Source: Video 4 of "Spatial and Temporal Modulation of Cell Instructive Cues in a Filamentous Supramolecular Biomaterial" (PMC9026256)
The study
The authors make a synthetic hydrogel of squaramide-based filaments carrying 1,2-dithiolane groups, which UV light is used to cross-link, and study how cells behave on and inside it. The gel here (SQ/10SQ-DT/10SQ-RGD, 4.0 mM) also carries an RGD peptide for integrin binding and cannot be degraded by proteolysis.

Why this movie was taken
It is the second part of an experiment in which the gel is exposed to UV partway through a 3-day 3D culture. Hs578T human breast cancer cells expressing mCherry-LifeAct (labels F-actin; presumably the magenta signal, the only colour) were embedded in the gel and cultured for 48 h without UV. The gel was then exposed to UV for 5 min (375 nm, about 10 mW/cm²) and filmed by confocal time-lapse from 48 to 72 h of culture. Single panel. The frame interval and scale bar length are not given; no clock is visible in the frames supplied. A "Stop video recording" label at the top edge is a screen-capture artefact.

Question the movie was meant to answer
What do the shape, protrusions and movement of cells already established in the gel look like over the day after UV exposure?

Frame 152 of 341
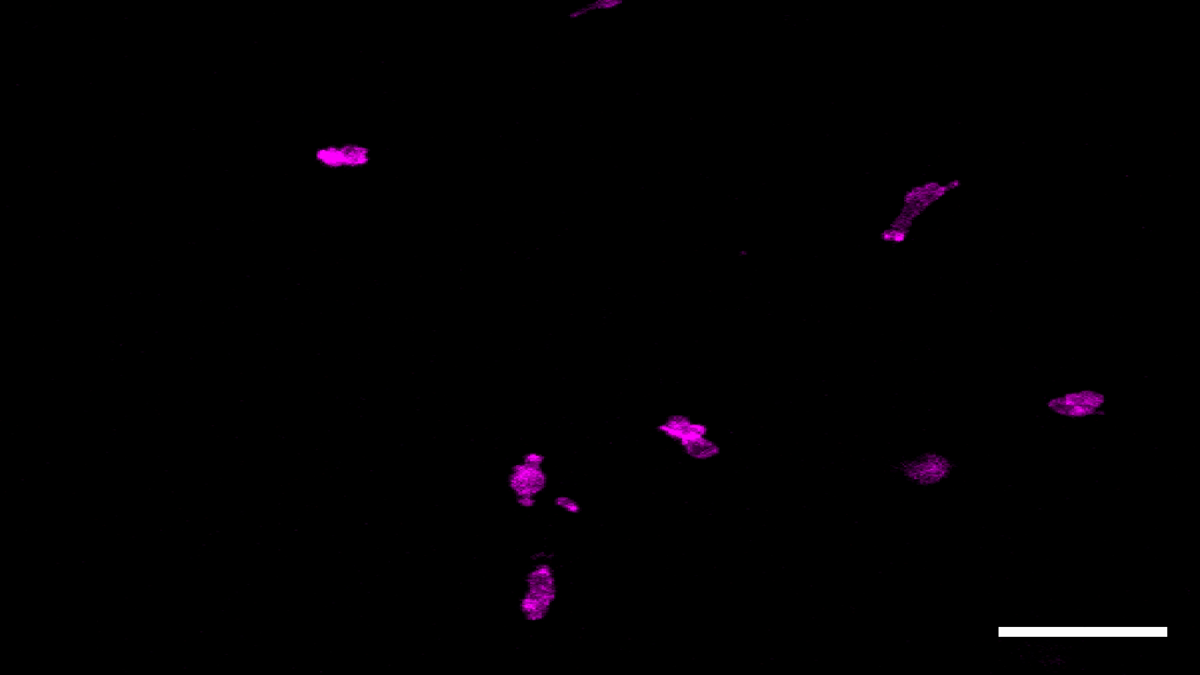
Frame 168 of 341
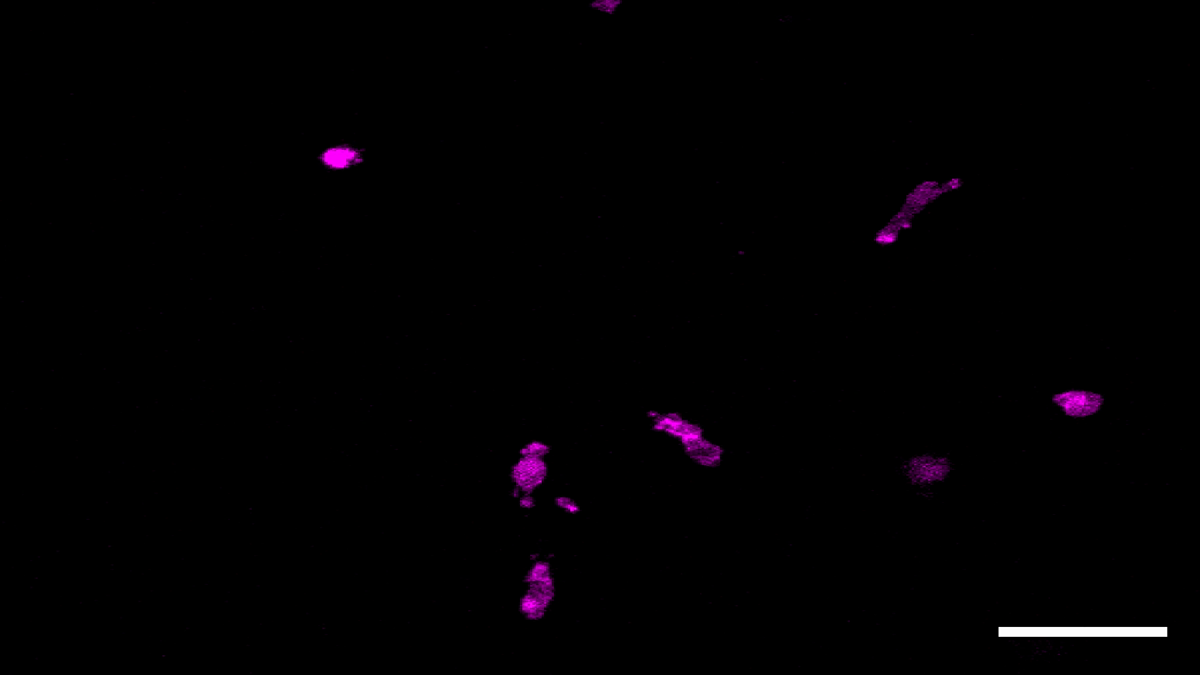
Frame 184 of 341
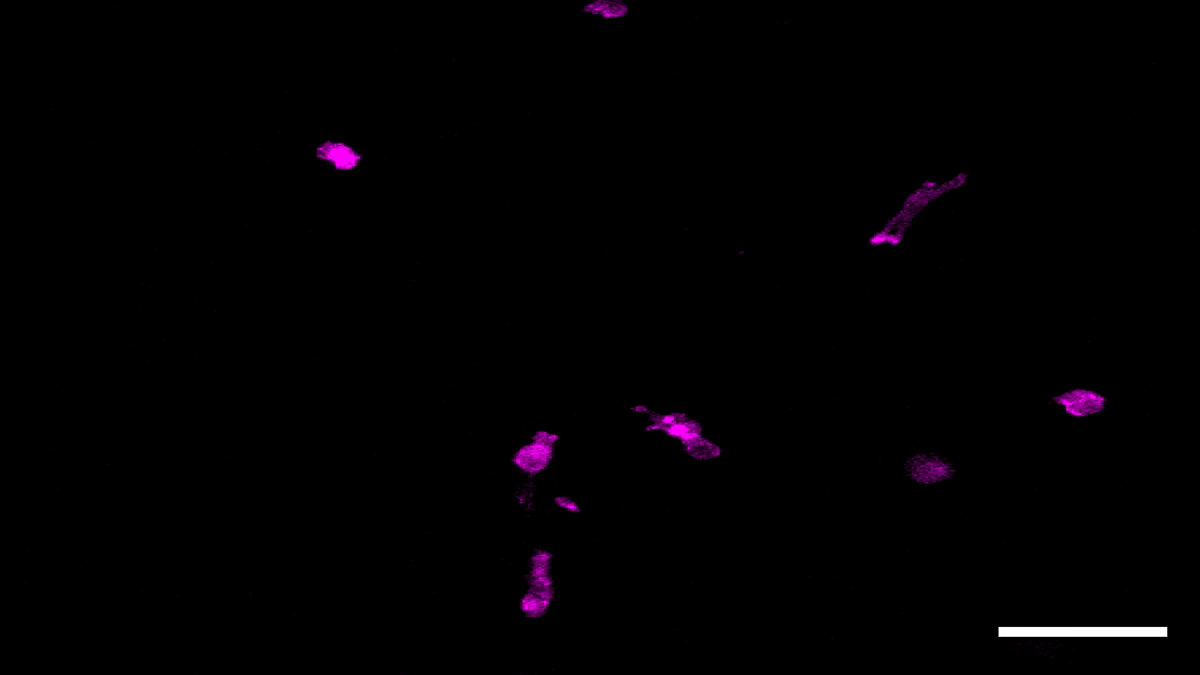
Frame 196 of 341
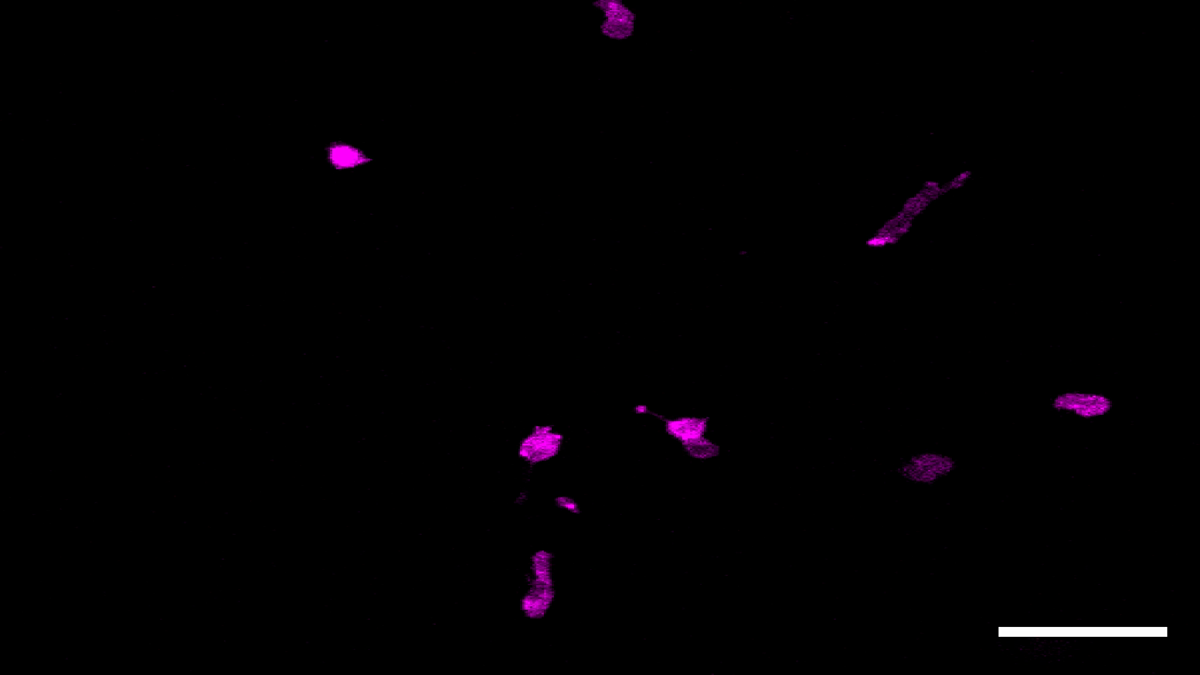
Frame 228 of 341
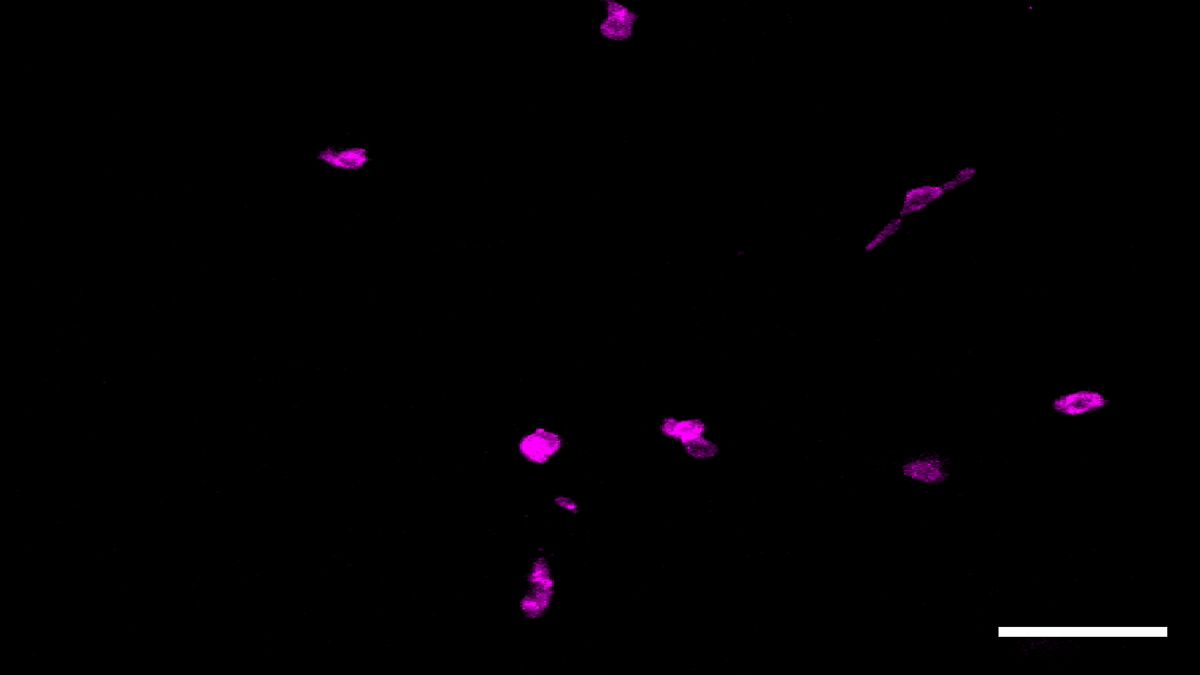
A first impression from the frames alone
The round cell steps out, reverses and returns to its starting place, then pushes a bulb into space once held by the elongated cell's neck. Seen: the round cell moves away from the elongated cell (136-204), pauses and rounds up, reverses (261-320) and ends almost exactly where it sat at frame 1. Its last bulb (330-340) lies where the elongated cell's near end was in frames 1-49. Outward path, return path and the elongated cell's long axis are nearly collinear. Established: cells can leave lasting channels in plastic gels. Inference: because this gel cannot be digested, filaments displaced before or after UV may leave a lane of least resistance, possibly set in place by covalent cross-linking, so that cells shuttle along old routes rather than explore. Aligned filaments or an adhesive trail could do the same, and one cell may return by chance.

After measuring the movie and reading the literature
Cancer cell shuttles along a lane already made
After the gel was stiffened with light, one cancer cell in the filmed field walked out and back along a short lane that cells had already used before the light, then pushed a bulb into room its neighbour had left; the paper already says cells mostly retrace earlier tracks after stiffening.

Three things could not be tested: the gel was not imaged in these movies, depth was lost in the maximum projection, and there is no 48-72 h movie without UV.

What is seen is clear but small: one full trip out and back by one of about eight cells in one field. The round cell rests near (528,499), leaves at about frame 109-131, reaches (540,441) near frame 211 and is back near (531,499) from frame 318. That is 57 px, almost two body diameters, ending about 2.4 px from the start, with return and outward paths 2.5 px apart on average. Debris barely moves, so it is not drift. The last frame is a repeat of the first and was left out. The final bulb lies 89-91% in space occupied at frame 1; its lower part was still 71% occupied at frame 49 and empty by frame 131. Rotated copies overlap 9% on average, 57% at most.

Video 3 is the same field before UV. There too an upper cell goes from (548,436) to a contact near (524,486), an upper cell is again at (540,432), and it comes down to (528,498). Identity during contact is uncertain, but the same two ends were in use before the light. So UV is not needed for shuttling in this place.

A lane pressed open earlier and used again is the best account, about 70%. Against a strict reading, small rotations fit the old ground as well as the real path does; only 3 of 7 regions beat every rotation; and three cells or pairs each took 441-673 px of unvisited ground. An adhesive trail remains possible. Across the field, overlap with the preceding window's tracks was 44% before UV, 69% across it and 63% after, which fits the paper but is one field without a time-matched control. None of four cells in Videos 1 and 2 made such a trip.

The paper already states the main point: after UV, cells backtrack through channels from the first 48 h and move primarily along earlier tracks. Its figures show the cavities and shorter reach. The nearest other papers opened report lasting channels in plastic gels and revisiting of footprints on flat patterns. What is left is a detail from one cell pair: the lane was in use before UV, and the bulb entered vacated room.

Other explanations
Adhesive trail or aligned filaments instead of an open cavity, about 15%. For: the movie shows only actin; MDCK cells follow their own footprints on patterned surfaces (PMC8257581). Against: cavities are photographed in this gel without UV. Both could act.
Chance return in a confined, jittering cell, about 8%. For: one trip, and rotations near the lane do as well. Against: return within 5.3 px of the outward path, same ends in Video 3.
Pull-back by neighbour, retraction fibre or elastic gel, about 4%. For: thin material behind the cell in frames 168-196. Against: the cell stays out for tens of frames and a new leading bulb precedes its return. No force was measured.
Outward and return at different depths, about 3%, not testable in a maximum projection.
Drift, loop or splice: rejected.

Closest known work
PMC9026256 (source; opened, relevant sections read): nearest. Same cells, gel and movie; states backtracking along earlier tracks after UV. Left as new: only the details from one cell pair (same lane used before UV; bulb in vacated room).
PMC6175826 (opened, passages read): cancer cells open lasting channels in high-plasticity gels without proteases. Same: permanent mechanical channels. Differs: no mid-culture stiffening; re-use after reversal not seen in the passages read.
PMC8257581 (opened, passages read): MDCK cells on micropatterns reverse at the edge of their own footprint and revisit it. Same: out-and-back on visited ground. Differs: flat patterned surface, footprint rather than a lane in a 3D gel.
PMC10980809, PMC9110550, PMC10431708 (search abstracts only, not opened): guidance by ready-made interfaces, collagen channels or tracks left by other cells.

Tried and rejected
Whole-mask centroid of the round cell fails when it touches the elongated cell; replaced by an inscribed-circle body track. Frame 341 dropped (loop). Rotation test is weak for cells that hardly moved: left 77% against null maximum 79%, pair 55% against 72%, dim cell 59% against 66%, top 100% against 100%. Shifting the registration by up to 10 px gives 70-99% overlap for the round trip. Angles are correlated, so no p value. The upper fibre left behind lies 100% in the cells' own frame 101-300 footprint, which is expected and not evidence of a groove.

